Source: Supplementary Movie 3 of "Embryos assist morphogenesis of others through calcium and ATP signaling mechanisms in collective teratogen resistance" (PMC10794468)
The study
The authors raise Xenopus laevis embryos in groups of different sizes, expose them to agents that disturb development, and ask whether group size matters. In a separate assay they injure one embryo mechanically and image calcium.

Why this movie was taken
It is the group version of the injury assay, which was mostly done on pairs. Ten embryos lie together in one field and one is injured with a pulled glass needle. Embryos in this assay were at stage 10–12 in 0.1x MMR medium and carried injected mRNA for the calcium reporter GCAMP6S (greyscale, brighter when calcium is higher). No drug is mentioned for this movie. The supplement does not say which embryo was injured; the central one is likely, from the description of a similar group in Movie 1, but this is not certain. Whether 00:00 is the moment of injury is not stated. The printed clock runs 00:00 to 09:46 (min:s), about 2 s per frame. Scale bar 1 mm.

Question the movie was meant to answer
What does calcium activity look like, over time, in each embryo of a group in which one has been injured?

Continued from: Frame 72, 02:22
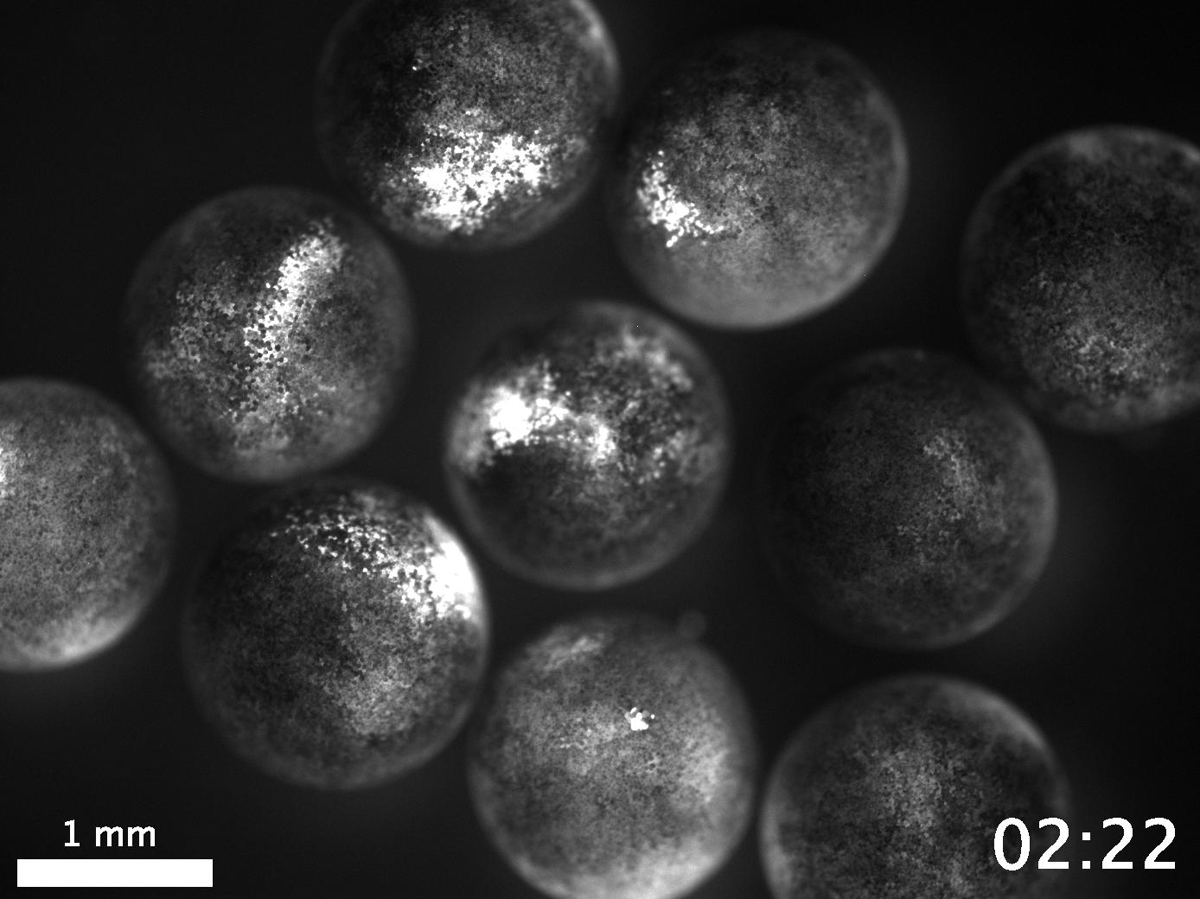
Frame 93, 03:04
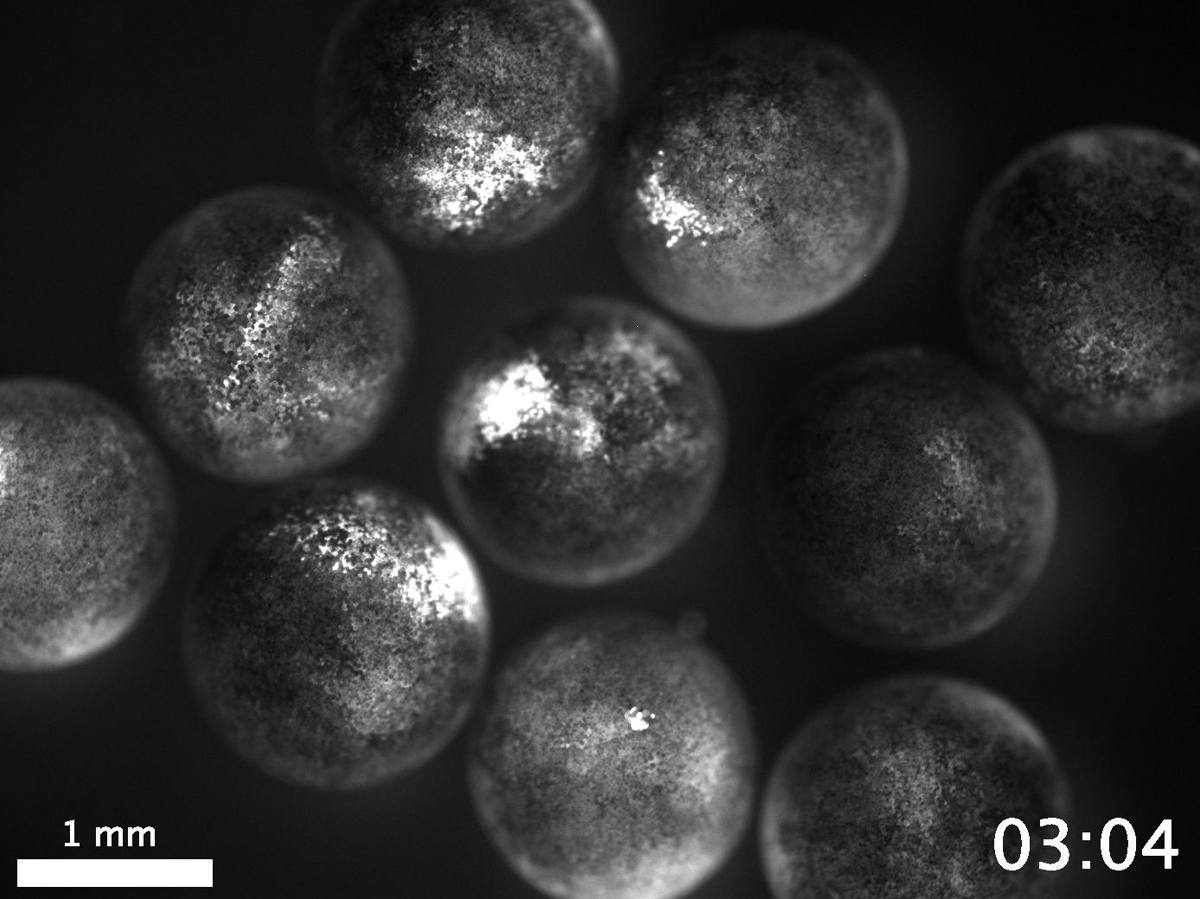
The presumed injured embryo has raised calcium again at one end of its band, and the upper-left neighbour now reactivates on the side facing it. In the central embryo the cells that dimmed after the first wave brighten until, by about 02:50, they form a saturated patch roughly 0.3–0.4 mm across, while the band's other end keeps fading. Renewed store release or continuing entry at a wound could explain this better than slow clearance alone. The embryo is also rolling slowly, which has carried its surface cells about 0.25 mm toward the upper-left neighbour since the start; following the same cells, the rise remains.

In the upper-left gastrula the first band thins, its upper part dimming first, while its lower, inward end stays bright. Behind it, cells low on the facing side brighten and by 03:04 reach back toward the rim. The lower-left response also grows, its speckled band filling in and its flank saturating again until about 02:40. These two neighbours were also the first to respond initially, so a second signal from the central embryo is plausible. I cannot exclude independent re-firing by cells leaving a refractory state.

The embryo below has lost its facing patch but keeps its compact cluster. The top embryo's patch thins along its edges, and the upper-right response barely changes. No new embryo responds.

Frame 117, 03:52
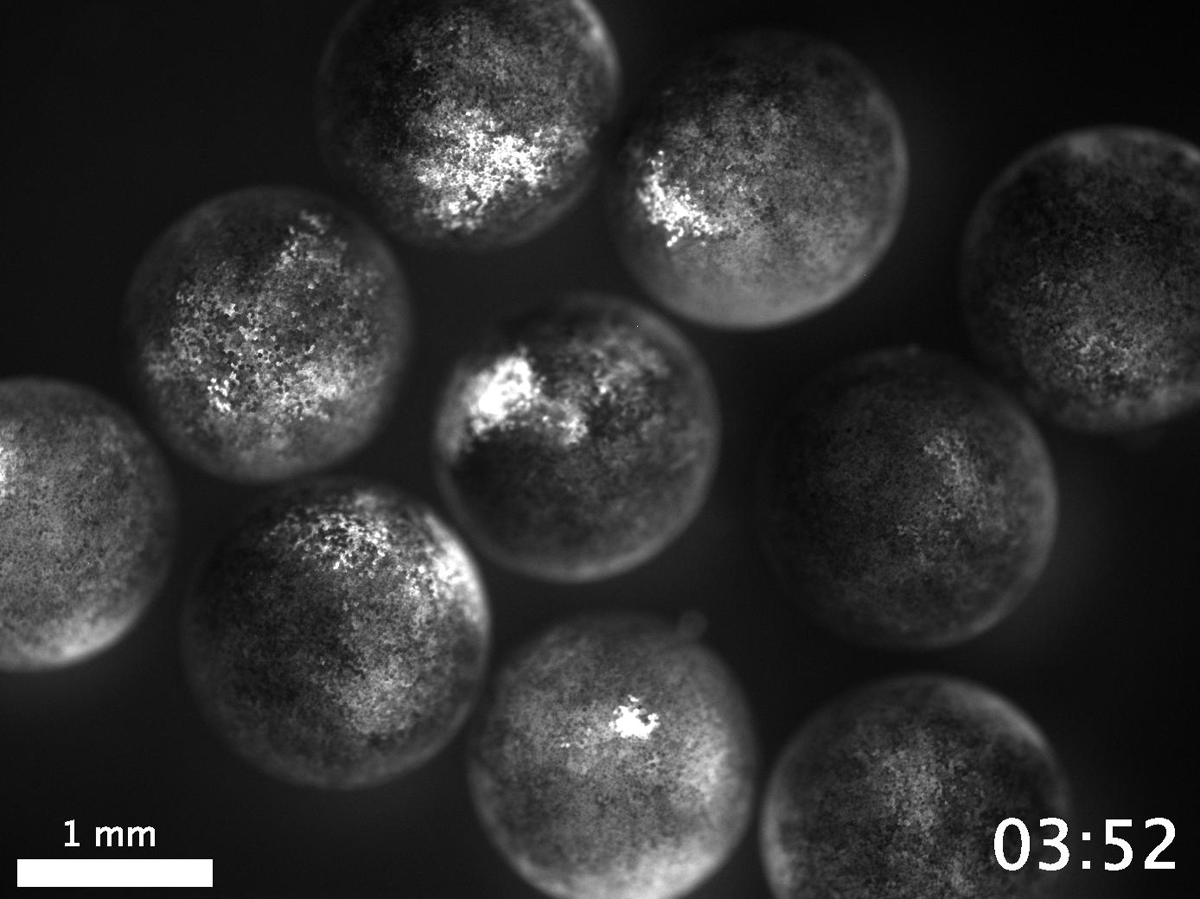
The upper-left gastrula is firing a second time, and the embryo below raises calcium again around its compact cluster. In the upper-left embryo the first band dissolves into scattered bright cells, but a new patch grows on the lower part of the side facing the central embryo, where cells had recovered from the first pulse. It now extends from near the rim inward to meet the lower end of the old band. The same tissue responding again within about three minutes implies that its receptors or stores have recovered, and its position fits a renewed signal from the central or lower-left embryo, though spontaneous re-firing is possible.

In the embryo below, the cluster stays nearly constant until about 03:44, then grows from roughly 0.12 to 0.26 mm in its longest dimension by 03:52 as adjoining cells switch on. That abrupt recruitment makes fixed expression or leaked reporter insufficient explanations. The cluster probably marks stressed or damaged cells that intermittently release calcium and excite their neighbours through gap junctions or local ATP. Because it lies inward from the now-quiet facing rim, a fresh signal from the central embryo is less likely, though not excluded.

The lower-left gastrula loses much of its saturation, as expected when calcium clearance overtakes release. The central patch shrinks slightly. The top and upper-right responses persist, and no new embryo joins.

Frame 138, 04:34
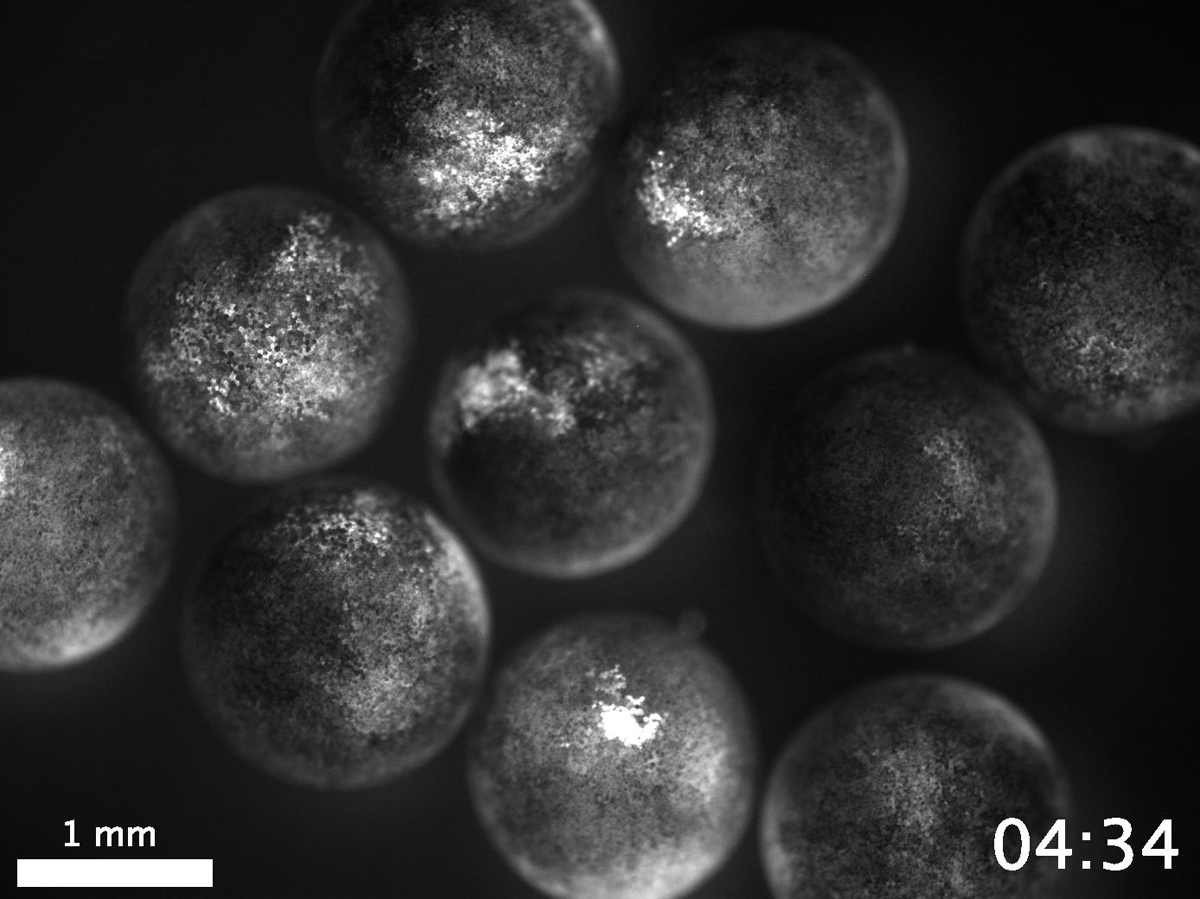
The embryo below the central one is passing calcium outward from its own cluster, while the presumed injured embryo recovers. The cluster first fills out to roughly 0.3 mm across; from about 04:12 a looser group of cells switches on beside it and extends some 0.15 mm toward the rim facing the central embryo. Spread from the cluster outward, at a few µm/s, supports a local source relayed through gap junctions or ATP, and argues against a new signal arriving from the central embryo.

In that central embryo the re-brightened patch loses its saturation, so calcium clearance has probably overtaken renewed release or entry. The lower-left gastrula's facing flank likewise dims steadily.

The second response of the upper-left gastrula keeps recruiting. From the patch low on the facing side, activity spreads through the middle of the embryo, and cells at the upper end of the old band and along the facing side above the patch switch on too. Most of this tissue took part in the first pulse, so cells are releasing calcium again after recovering, through local relay or a lingering stimulus. The top and upper-right responses fade only slightly, and no new embryo joins.

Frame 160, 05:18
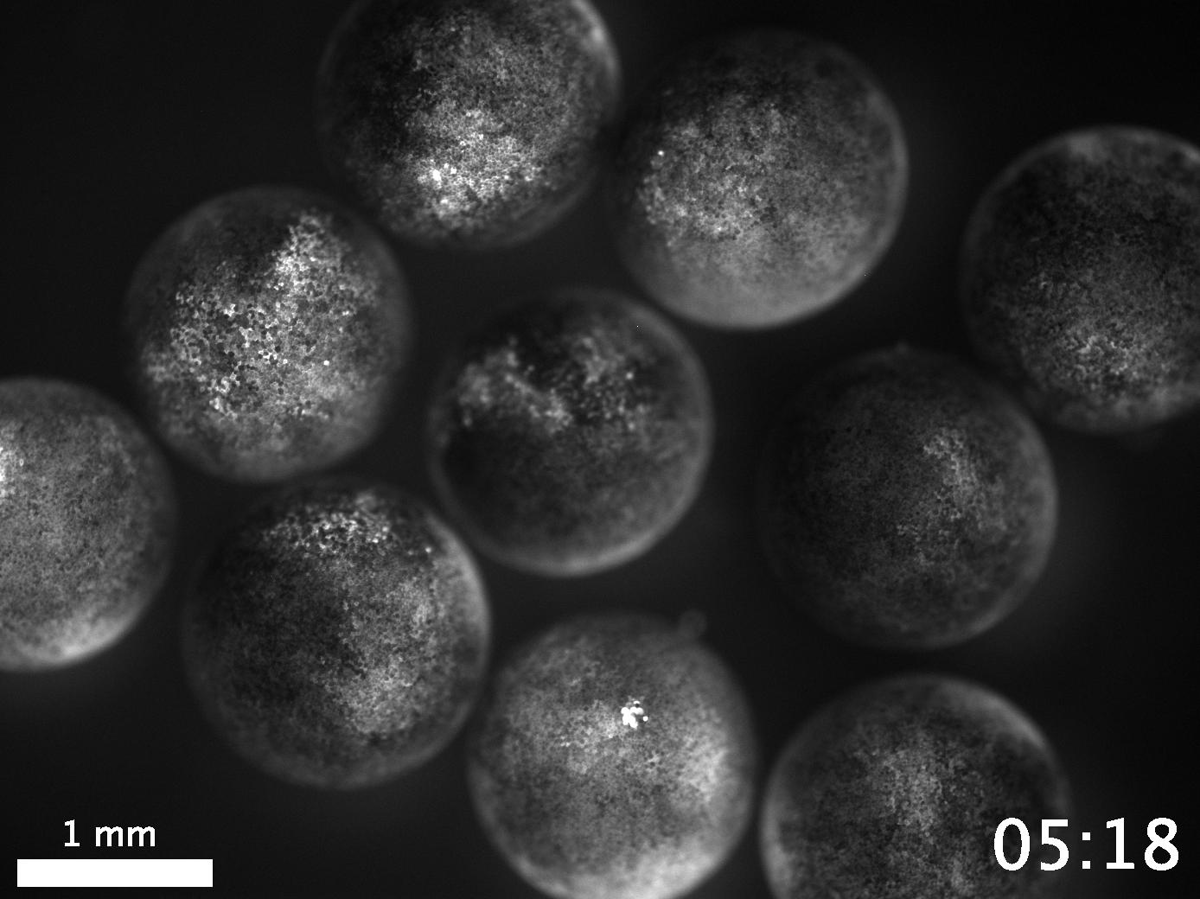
Calcium is now falling across most of the group, as pumping into stores and out of the cells overtakes release. The upper-right gastrula was the last neighbour to join, yet its cluster loses most of its brightness between about 04:42 and 05:04, leaving a few bright cells, while the earlier-responding upper-left embryo stays active. The top embryo's patch also loses most of its active area. Recovery therefore does not follow recruitment order across embryos; each tissue's stimulus exposure, store content or receptor desensitization probably sets the duration.

The upper-left embryo is at the height of its second response, which at about 05:00 covers more of the surface than the first one did. It then begins to repeat the first pattern: cells near the facing rim dim first, while the upper arm and the cells farther from the central embryo brighten, so the second release is also moving away from the facing side.

In the embryo below, the cells recruited around the cluster recover first, and the bright core shrinks from roughly 0.3 to 0.12 mm. A transient outward spread around a persistent core supports a local source, such as a few damaged cells.

The central embryo's renewed patch sinks toward the level of its surroundings, though isolated cells in the other lobe brighten, suggesting uncoordinated release. No new embryo joins.

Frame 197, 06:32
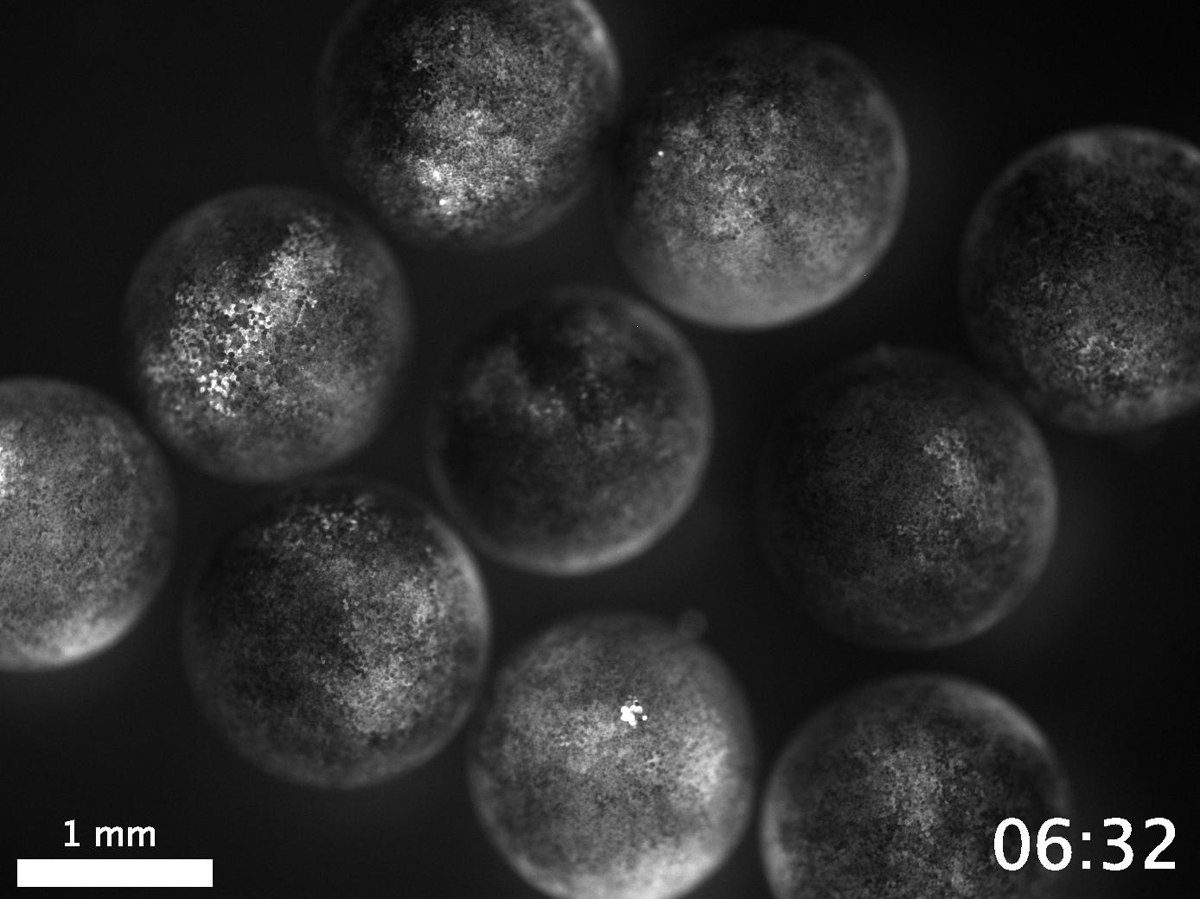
The presumed injured embryo is returning to low resting calcium, while the upper-left neighbour keeps signalling without it. In the central embryo both lobes and the original band fade steadily until only a few faint cells remain. The silent embryos keep their brightness, so bleaching is unlikely. Higher reporter expression alone therefore cannot explain that band; its cells held raised calcium, and entry or release there has now probably stopped. Resealed membranes could explain this, but no closure is visible, and in the companion recording of one injured embryo the wound stays a bright, compact spot for over 19 min. Here only the cluster in the embryo below behaves that way, which leaves the identity of the injured embryo less certain; a small wound that healed quickly remains possible.

In the upper-left gastrula the second pulse completes its move away from the central embryo: cells on the facing flank dim, while those along a diagonal band farther away stay bright and some at its lower, outer end brighten. Activity persisting farthest from a quiet source suggests local relay, stored calcium release or lingering ligand acting on less desensitized cells.

The lower-left response shrinks to scattered weak cells, the upper-right one is nearly gone, and the top patch is reduced to a few active cells. The compact cluster below stays bright without recruiting neighbours, consistent with persistent local damage. No new embryo joins.

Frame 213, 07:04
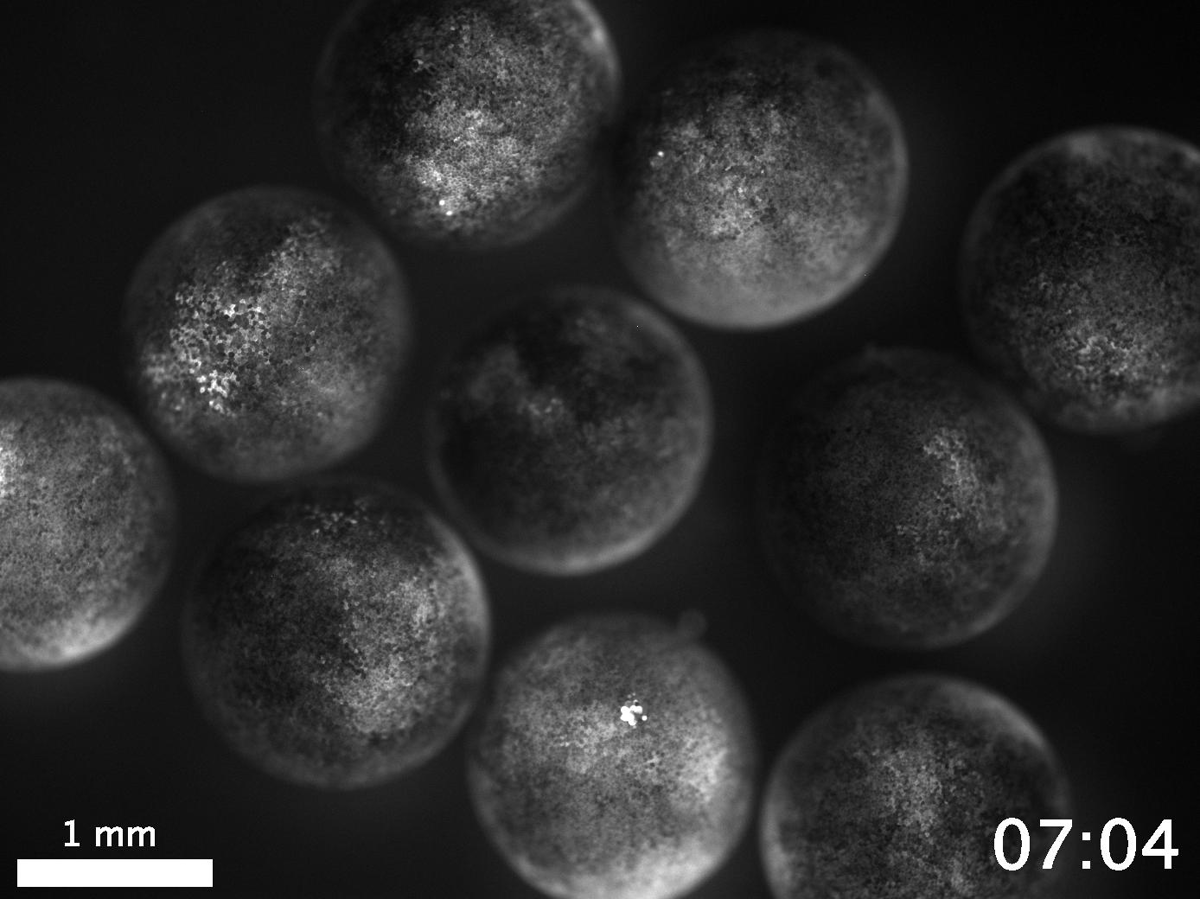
The upper-left gastrula, the last neighbour with strong widespread activity, is now recovering from its second pulse as its cells clear calcium faster than they release it. The upper arm of its diagonal band dims steadily toward the level of the surrounding ectoderm, and the scattered cells farther down fade too. A small group at the lower, outer end stays brightest. These cells have stayed active since about 03:00, through both pulses, so how long a cell holds calcium high here does not depend simply on when it was activated; persistent release, slow clearance or higher reporter content could distinguish them. I see no advancing front or renewed rise, which suggests that relay has stopped.

The central embryo loses a little more signal from its few faint cells, and the top embryo's patch fades slightly, leaving one or two bright points near its facing rim. The cluster in the embryo below holds its size and brightness without exciting neighbours. Its sustained signal, while the surrounding tissue is quiet, fits a local defect better than a lingering group-wide stimulus. No new embryo joins.

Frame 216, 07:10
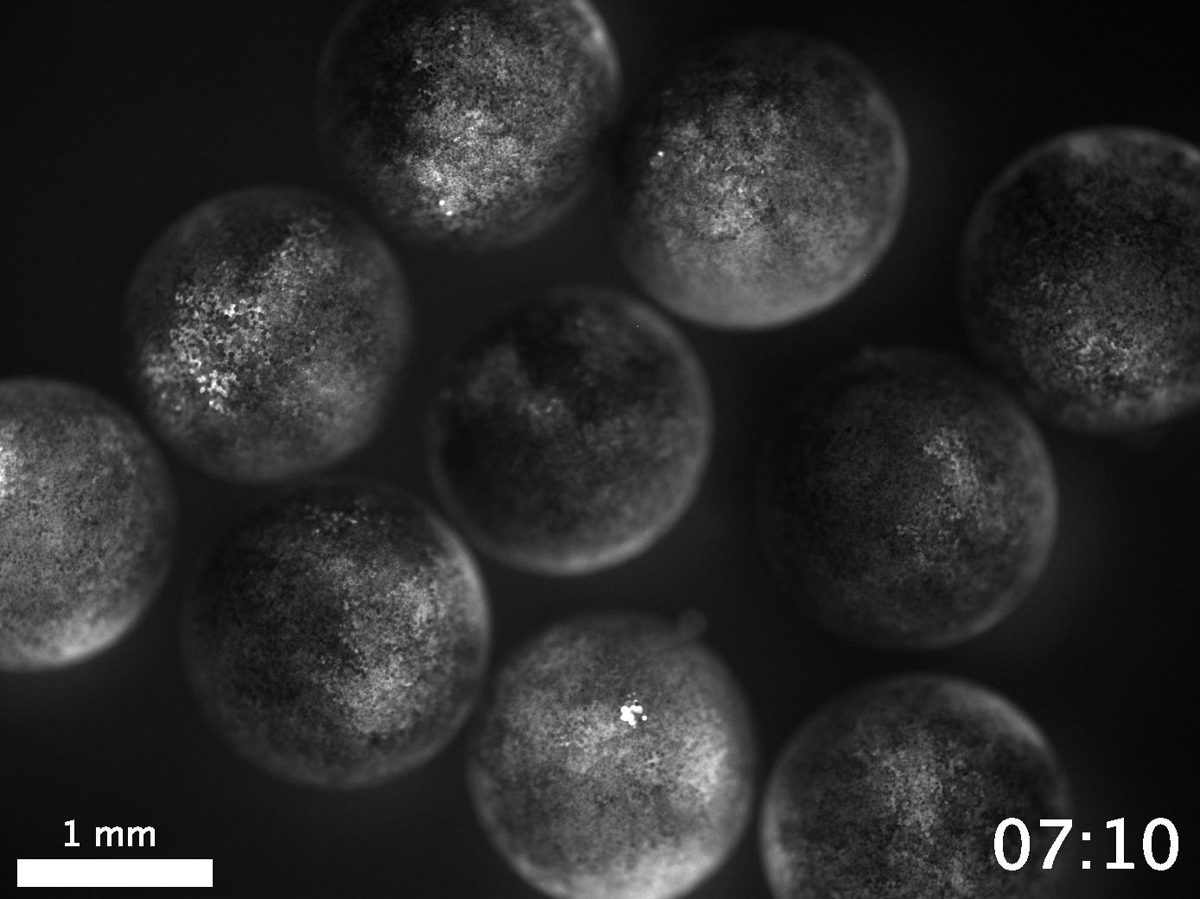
The group's calcium activity does not visibly change over these 6 s. The first wave in the central embryo would have crossed nearly 0.2 mm of ectoderm in this time, so no comparably fast regenerative wave is running in the visible tissue. The remaining bright cells in the upper-left gastrula keep their places and nearly their brightness, so their clearance is too slow to resolve in 6 s. Likewise, the cluster in the embryo below recruits no neighbours.

The right embryo still gives no calcium response. Its faint streak of brighter cells on the side away from the central embryo keeps its shape and intensity, which suggests uneven GCAMP6S inheritance or pigment rather than signalling. That streak shows that at least some of its cells probably carry the reporter, but the flank facing the central embryo is dim, so a weak response there could still have been missed.

